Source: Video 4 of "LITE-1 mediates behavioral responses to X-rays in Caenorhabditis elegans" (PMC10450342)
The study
The authors aim X-rays at single freely moving worms, film their behaviour, and test whether the UV-photoreceptor proteins LITE-1 and GUR-3 play a part in any response.

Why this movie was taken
It is one of a set comparing strains in the focused-beam test. It should show one adult hermaphrodite gur-3(ok2245) lite-1(ce314) double mutant, with loss-of-function mutations in both genes, crawling on a bacteria-seeded agar plate. Identification rests on the file number; no strain label is visible in the two frames supplied. Single panel, transmitted white LED light, no fluorescent marker; the yellow is not a reporter. The red circle marks the beam location (beam 0.85 mm full width at half maximum; no scale bar in the frames supplied). The text "X-ray ON" labels stimulation, at 1 Gy/s. The protocol was 30 s baseline, a 10 s pulse, then 10 s after; the stage could be moved to re-centre the worm before the pulse. The supplement says before, during and after are shown, but both supplied frames read "X-ray ON". Frame interval and playback speed are not stated.

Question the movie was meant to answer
Does the worm's movement or position relative to the circle change when the X-ray beam is on, and if so, how and when?

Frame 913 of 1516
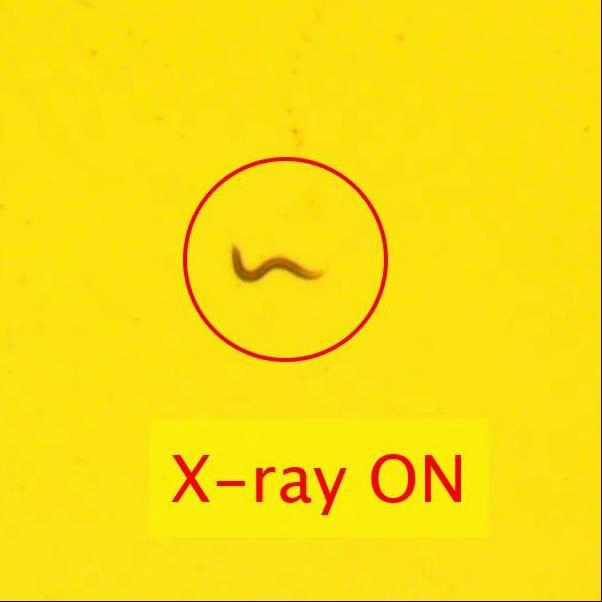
The worm crawls by passing dorsoventral bends along its body: cholinergic motor neurons contract the body-wall muscle on one side while GABAergic neurons relax the opposite side. Premotor interneurons set direction, with AVB promoting forward crawling and AVA reversal. In other work, LITE-1 acts in sensory neurons such as ASJ and ASH in light sensing, while GUR-3 in the pharyngeal I2 neurons detects light and hydrogen peroxide; LITE-1 also serves peroxide sensing in the tail neuron PHA [PMC9521893]. X-rays split water into reactive oxygen species, so they might engage either protein directly or through these products. This animal should lack both functions, so the experiment asks whether it still flees the beam.

The pulse has only just begun, and it catches the worm already easing backward, tail first, by about 5% of body length over the preceding second. Several reversals and pauses of its own came before that, with no beam. The worm lies wholly inside the circle, near its centre, where dose rate should be highest. Its alternating bends, with the tail end sharply flexed, show muscles holding a normal crawling posture, neither limp nor coiled. The paler end is probably the head, because gut granules darken the body behind the pharynx. Since the reversal started before the X-rays, only a change in its course from here could count as a response.

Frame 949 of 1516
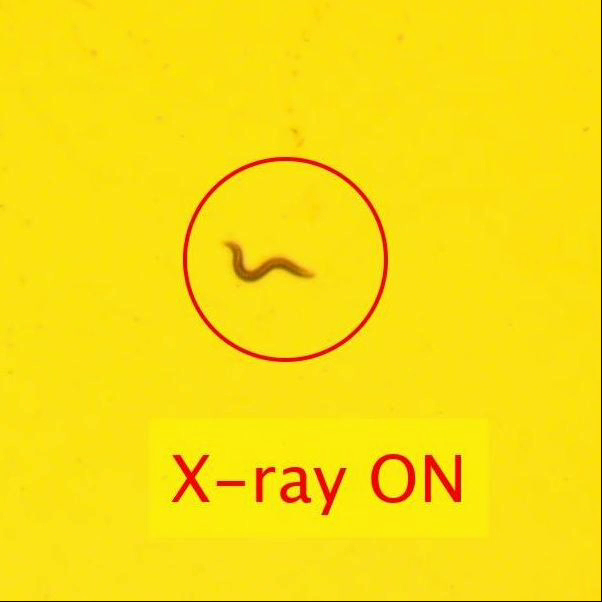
The worm carries on the slow reversal that was already under way when the pulse began. It glides tail first along its own track by about 7% of body length at an even pace, about the same as in the second before the X-rays, so onset neither starts nor visibly speeds the movement. The sharply flexed end, probably the tail, pushes outward and hooks into a new bend while the paler, probable head draws in. The two mid-body bends stay almost fixed on the agar as the body slides through them, so each muscle segment takes up the bend of the one leading it with little slip.

This direction of travel fits AVA driving the A-type motor neurons, which in other work can generate the backward rhythm themselves [PMC5780044]. Proprioceptive coupling between motor neurons probably helps pass the bends along.

The worm stays well inside the circle, with no vigorous flight. Because the reversal preceded the beam and kept its speed, it is most simply read as spontaneous rather than as a response independent of LITE-1 and GUR-3.

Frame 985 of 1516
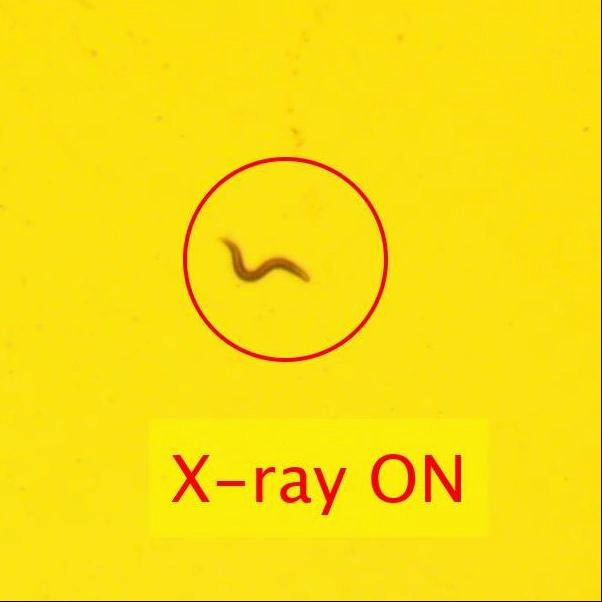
The worm's reversal runs out: it slips about 4% of body length farther backward, nearly all in the first third of the interval, then holds almost the same posture. Its mid-body bends stay put on the agar, so body-wall muscles keep the posture without passing a wave along. Only the ends rework their bends early on: the tail unhooks and straightens outward, while the probable head swings to its other side and stays there.

The trailing end now looks blunt and rounded, whereas the leading end narrows to a fine point, as a hermaphrodite tail does. This supports the head assignment and hence a short reversal, in which AVA and A-type motor neuron drive has probably just faded. The head's swing fits the head muscles' independent side-to-side searching, although the neurons cannot be seen.

With the beam still on, the worm remains well inside the circle and slows rather than accelerates. That fits lost LITE-1 and GUR-3 function, although one worm cannot prove it.

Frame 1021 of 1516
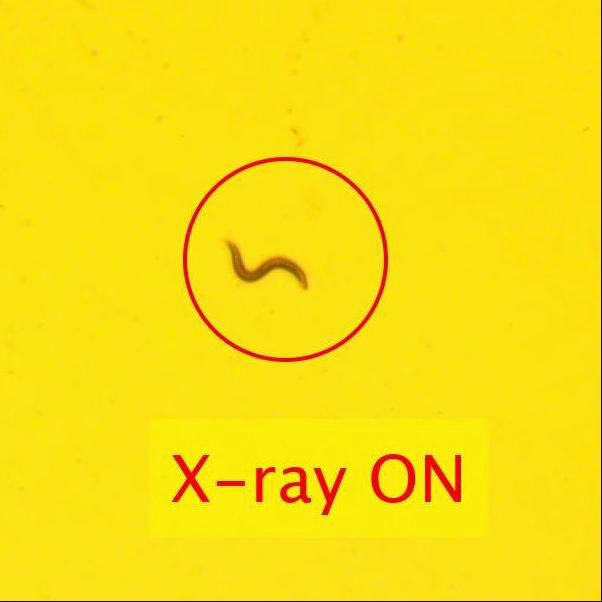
The worm switches from its ended reversal to slow forward crawling while its head probes. The probable head first flicks toward one side, straightens, then sweeps to the other and deepens into a hook. The two mid-body bends stay almost fixed on the agar. Such independent swinging suits a head, whose muscles receive their own motor input from neurons such as RMD and SMD, and it supports reading the earlier glide as a short reversal.

For the first quarter the trunk stays put; then the pointed tail draws in along its track and the body slides forward by about 4–5% of body length, gathering pace as the hook deepens. The body is therefore beginning to follow the head, probably as drive passes from AVA and A-type toward AVB and B-type motor neurons.

Slow movement with head searching resembles dwelling on food, a state of slow travel with frequent reversals [PMC3610905]. The beam is still on, yet the worm stays well inside it without sustained flight, consistent with lost photoreceptor function but not proof of it.

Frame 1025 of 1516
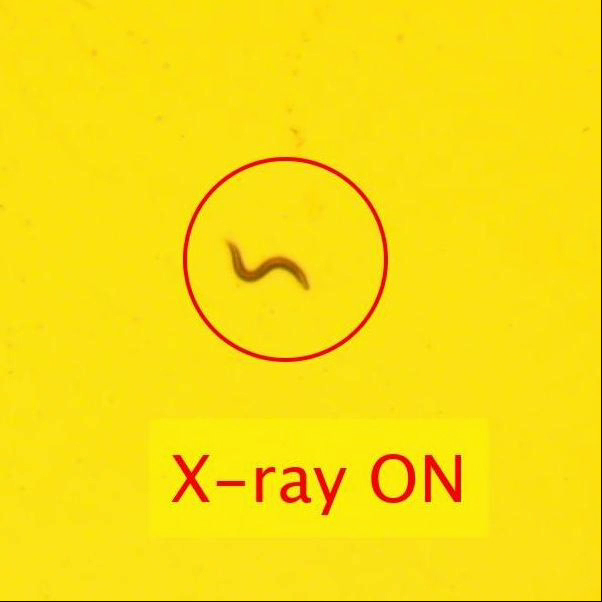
The worm's probable head starts to swing back out of its hook. The blunt tip moves outward by only about two percent of body length, and the bend just behind it opens slightly, while the two mid-body bends and the pointed tail barely shift on the agar. The head muscles are probably shifting contraction from the inner side of the hook toward the outer side, perhaps through alternating RMD and SMD drive; in other work SMDD neurons both bend the head and sense its stretch [PMC6010301].

The trunk's slide is too small to separate from no movement here. At the pace of the last interval, though, these four frames would bring less than one percent of body length, so the forward crawl may simply be continuing unseen.

The beam is still on and the worm remains well inside the circle. A small head movement like this looks like continued searching rather than escape, and nothing ties it to the X-rays.

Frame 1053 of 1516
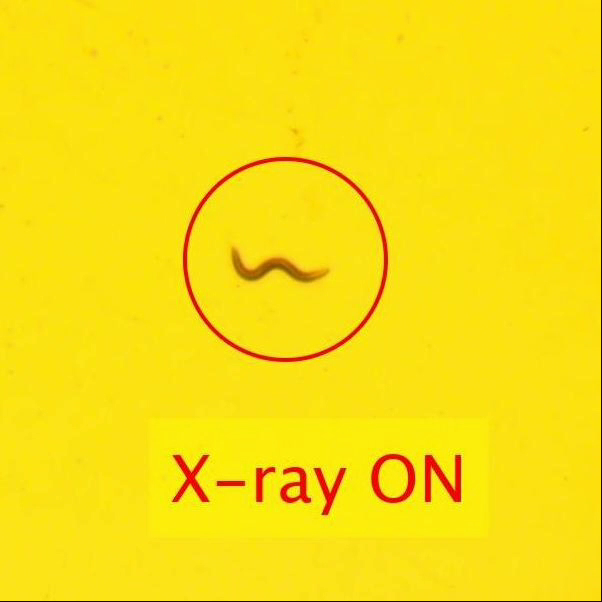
The worm now clearly crawls forward, continuing the switch from its earlier reversal. The probable head first swings quickly out of its hook and across to the other side, then reaches outward more gradually, leaving a new bend behind it. The pointed tail meanwhile draws in and the body slides forward by roughly 8–10% of body length, while the two older bends stay nearly fixed on the agar. The head muscles thus seem to start a bend that the neck and trunk begin to follow, probably as AVB and B-type motor neurons take over from AVA and A-type drive.

The leading tip is again pale, as expected of a pharynx region lacking gut granules, which strengthens the head assignment.

The beam is still on and the worm stays well inside the circle. Such a slow advance resembles ordinary crawling on food more than escape, though a weak response independent of LITE-1 and GUR-3 cannot be excluded.

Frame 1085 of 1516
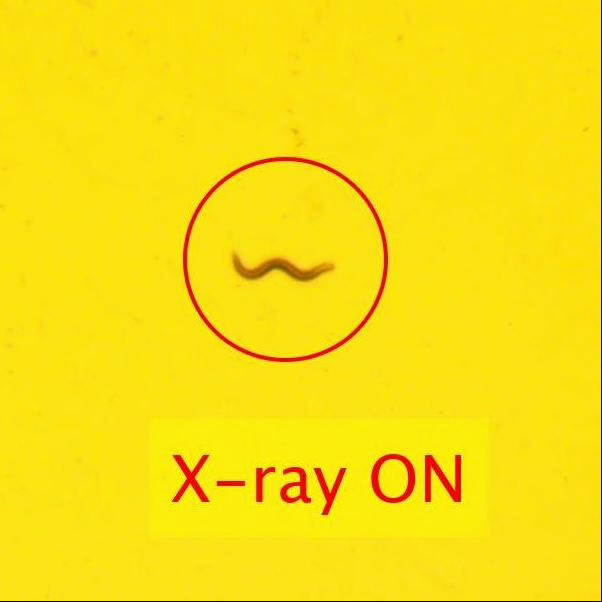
The worm keeps crawling forward, slowly, with the head setting a bend that the neck then adopts. The probable head first curls toward one side and hooks most strongly a little past halfway through, then swings back out and extends ahead, leaving a deeper bend just behind it. The pointed tail draws in along its track by about 5% of body length, and the tip of the head gains a similar distance, while the mid-body bends barely shift on the agar. This matched movement at both ends supports true forward sliding rather than head searching alone, probably under AVB and B-type motor neuron drive, with head motor neurons such as RMD and SMD adding the side-to-side swing.

The pace falls to roughly half that of the last interval, and no reversal or sharp turn interrupts it. With the beam still on, the worm remains well inside the circle, so continued exposure has not visibly built up into escape. By a similar point in the pulse, a wild-type animal filmed in the same test has turned and is heading out of the circle, so this mutant's slow crawl looks unlike avoidance, though one worm of each kind cannot settle the cause.

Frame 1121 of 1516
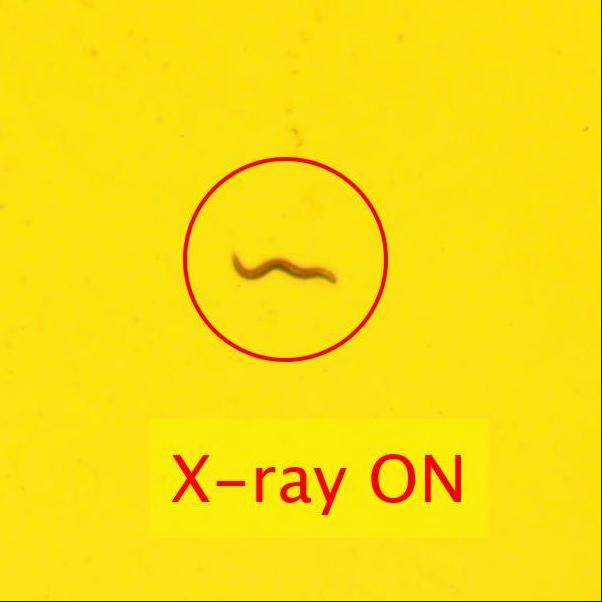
The worm ends its forward crawl and goes back to head searching. The body creeps forward by about 2–3% of body length in the first quarter, then stops. The probable head swings across to the opposite side, fastest at the start, then bends more slowly into a mild hook. The tip moves roughly 10–15% of body length, almost entirely sideways, while the pointed tail and the two rear bends then hold their places on the agar.

The neck bend that deepened in the last interval loses almost half its curvature nearly where it lies instead of passing backward. Head and neck muscles on its inner side have probably relaxed as the opposite side contracts, perhaps through RMD and SMD alternation, while B-type motor neuron drive to the trunk stays too weak to carry the wave. The earlier advance was therefore a bout of a few seconds, not the start of a sustained run.

With the beam still on and the worm well inside the circle, this stop-and-search pattern resembles dwelling on food more than escape. The worm also paused for about two seconds at a time before the pulse, so the stop need not be X-ray slowing.

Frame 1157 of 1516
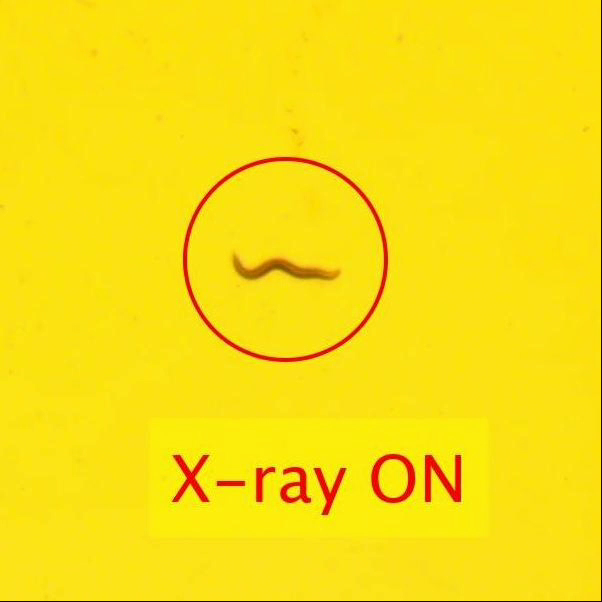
The worm keeps its trunk parked and makes another head-searching swing. The probable head holds its mild hook for most of the interval, shifting only slightly, then flips quickly to the opposite side near the end, so the tip ends up about 8–10% of body length from where it began. The muscles on the hook's inner side probably relax as those opposite contract, perhaps through another RMD and SMD alternation.

The shallow neck bend keeps its depth, and the two rear bends and the pointed tail stay fixed on the agar. Muscle tone along the trunk is thus held steady while only the head moves: its small outward gain comes from straightening, not forward crawling, and B-type motor neuron drive probably still fails to carry a wave into the trunk.

The beam is still on and the worm stays well inside the circle. A pause of this length, about two seconds counting the end of the last interval, resembles those the same worm made before the pulse, so it fits a dwelling-like rest better than escape or X-ray paralysis.

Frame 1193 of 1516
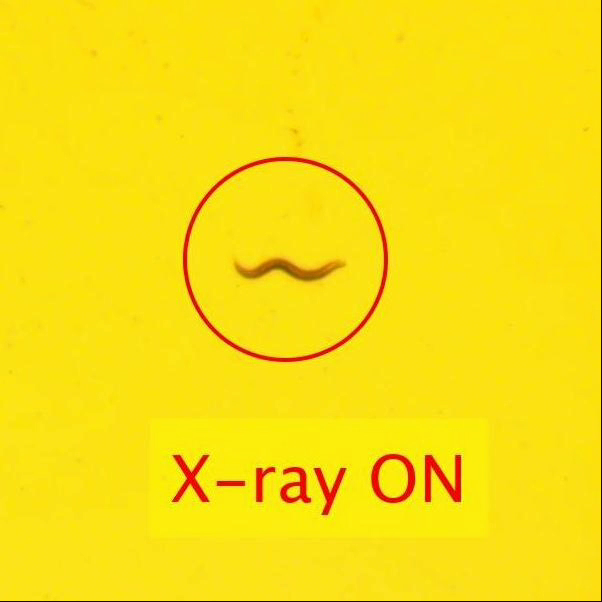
The worm ends its pause and eases forward again, with the neck taking up a bend that the head sets. The probable head keeps curling toward the side it flipped to in the last interval, extends briefly near the midpoint, hooks sharply to the same side, then reaches outward at the end. The almost straight region just behind the head becomes clearly bent and joins the shallow neck bend left on the same side, which deepens moderately. Muscles on the inner side have probably contracted, with B-type motor neurons carrying the bend from the head and neck toward the front of the trunk.

The body slides forward by about 6–7% of body length, mostly in the second half as the head hooks, and the pointed tail draws in to match, while the two older bends stay fixed on the agar. This marks true crawling, unlike the head searching of the previous interval.

The beam is still on and the worm stays well inside the circle. Alternating pauses and short, slow advances resemble dwelling rather than escape, and cannot be tied to X-rays or, from one worm, to the mutations.

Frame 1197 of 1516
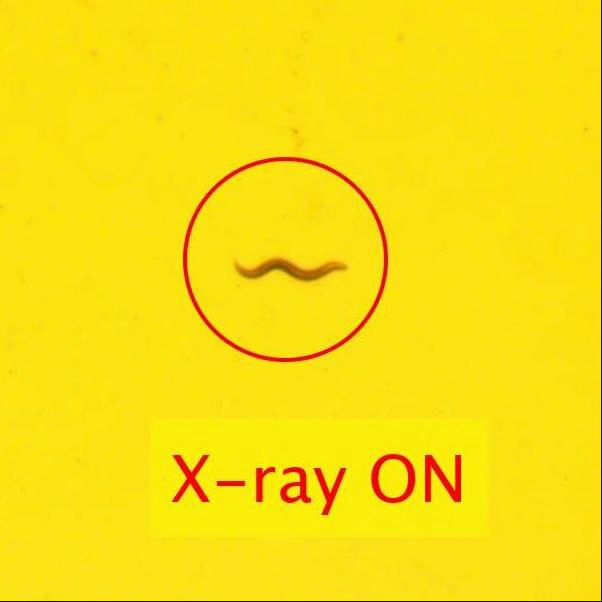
The worm's probable head swings to the other side, starting the next bend of the alternating pattern while the trunk holds still. The blunt tip moves by about 4% of body length, mostly sideways and mostly at the very start, with only a slight outward gain. The tip now points away from the side it was curled toward, and a shallow bend opposite to the deep one farther back appears just behind it. Head muscles on the inner side of this new bend have probably contracted as those opposite relaxed, perhaps through another RMD and SMD alternation.

The pointed tail and the two older bends stay fixed within the uncertainty of these few frames, so forward sliding is not visible here. Whether B-type motor neurons will carry the new bend into the trunk remains open.

With the beam still on and the worm well inside the circle, this is one head swing, not escape.

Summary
The worm crawls by passing dorsoventral muscle bends along its body: AVA with A-type motor neurons for reversal, AVB with B-type for forward travel. LITE-1 and GUR-3, the sensory proteins tested as possible drivers of avoidance, should be missing here. Times count from pulse onset and assume that the "X-ray ON" label, frames 913–1198, lasts the stated 10 s.

Before the pulse the worm alternated slow forward creeping, pauses and several reversals. It was already reversing slowly from about 1 s before onset. The reversal continued at the same pace for 1–2 s, covering about a tenth of a body length, and ended by 985 (2.5 s). Forward sliding began soon after, while the head searched; it was fastest at about 1021–1053 (4–5 s), slowed to 1085 (6 s) and stopped soon after. The trunk rested while the head swung to 1157 (8.5 s), then advanced again to 1193 (9.8 s), before a head swing at 1197 near pulse end. The two rear bends stayed nearly fixed on the agar while the body slid through them. Forward travel was about 25–30% of a body length, or 15–20% net of the reversal. Head identity and neuron assignments are inferred.

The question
No clear change. The whole worm stayed well inside the circle throughout the pulse, and its centre never went beyond about a quarter of the circle's radius from the middle. Its centre moved at about 0.03 body lengths per second during the pulse, 0.025 over the whole baseline, and about 0.04 in the 10 s before and in the period after. The reversal at onset began earlier and kept its pace, and no new reversal began during the pulse. After offset the worm again paused, crept and reversed, the first reversal starting about 1 s later.

The other strains' movies make the contrast. The wild-type worm turned and crossed the ring about 7–9 s into its pulse, and the gur-3 single mutant sped up and left at about 7–8 s. The lite-1 single mutant stayed inside, as here. The set therefore points to loss of LITE-1 as the main reason for lost escape, although each strain is shown by one animal and a weak response cannot be excluded.

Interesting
1. Head bends do not all spread alike. The neck bend lost almost half its curvature soon after 1085, stayed shallow through the pause to 1157, then was deepened by a new head bend on the same side as sliding resumed. Coupling between head and trunk motor circuits may be gated during pauses. I am fairly sure of the pattern, not the cause. Calcium imaging of SMD, AVB and B-type neurons could test it.

2. The reversal at onset looks like a response if only the pulse is seen, yet it started about 1 s too early. Frequent spontaneous reversals belong to dwelling on food [PMC3610905], so a short pulse will often coincide with one. Real and sham pulses in many mutants, scored from the baseline onward, would show whether reversal rate changes, including just after offset.

3. The worm is about 0.6 of the circle's diameter long. If the circle marks 0.85 mm, the worm is about 0.5 mm, yet an adult is about 1.2 mm [PMC3610905]. The wild-type and lite-1 adults have a similar ratio to rings of the same size in pixels, so the circle is probably drawn wider than the half-maximum width, if magnification matched. The dose along the body would then fall off inside the circle. A scale bar and a film dose map would settle it.

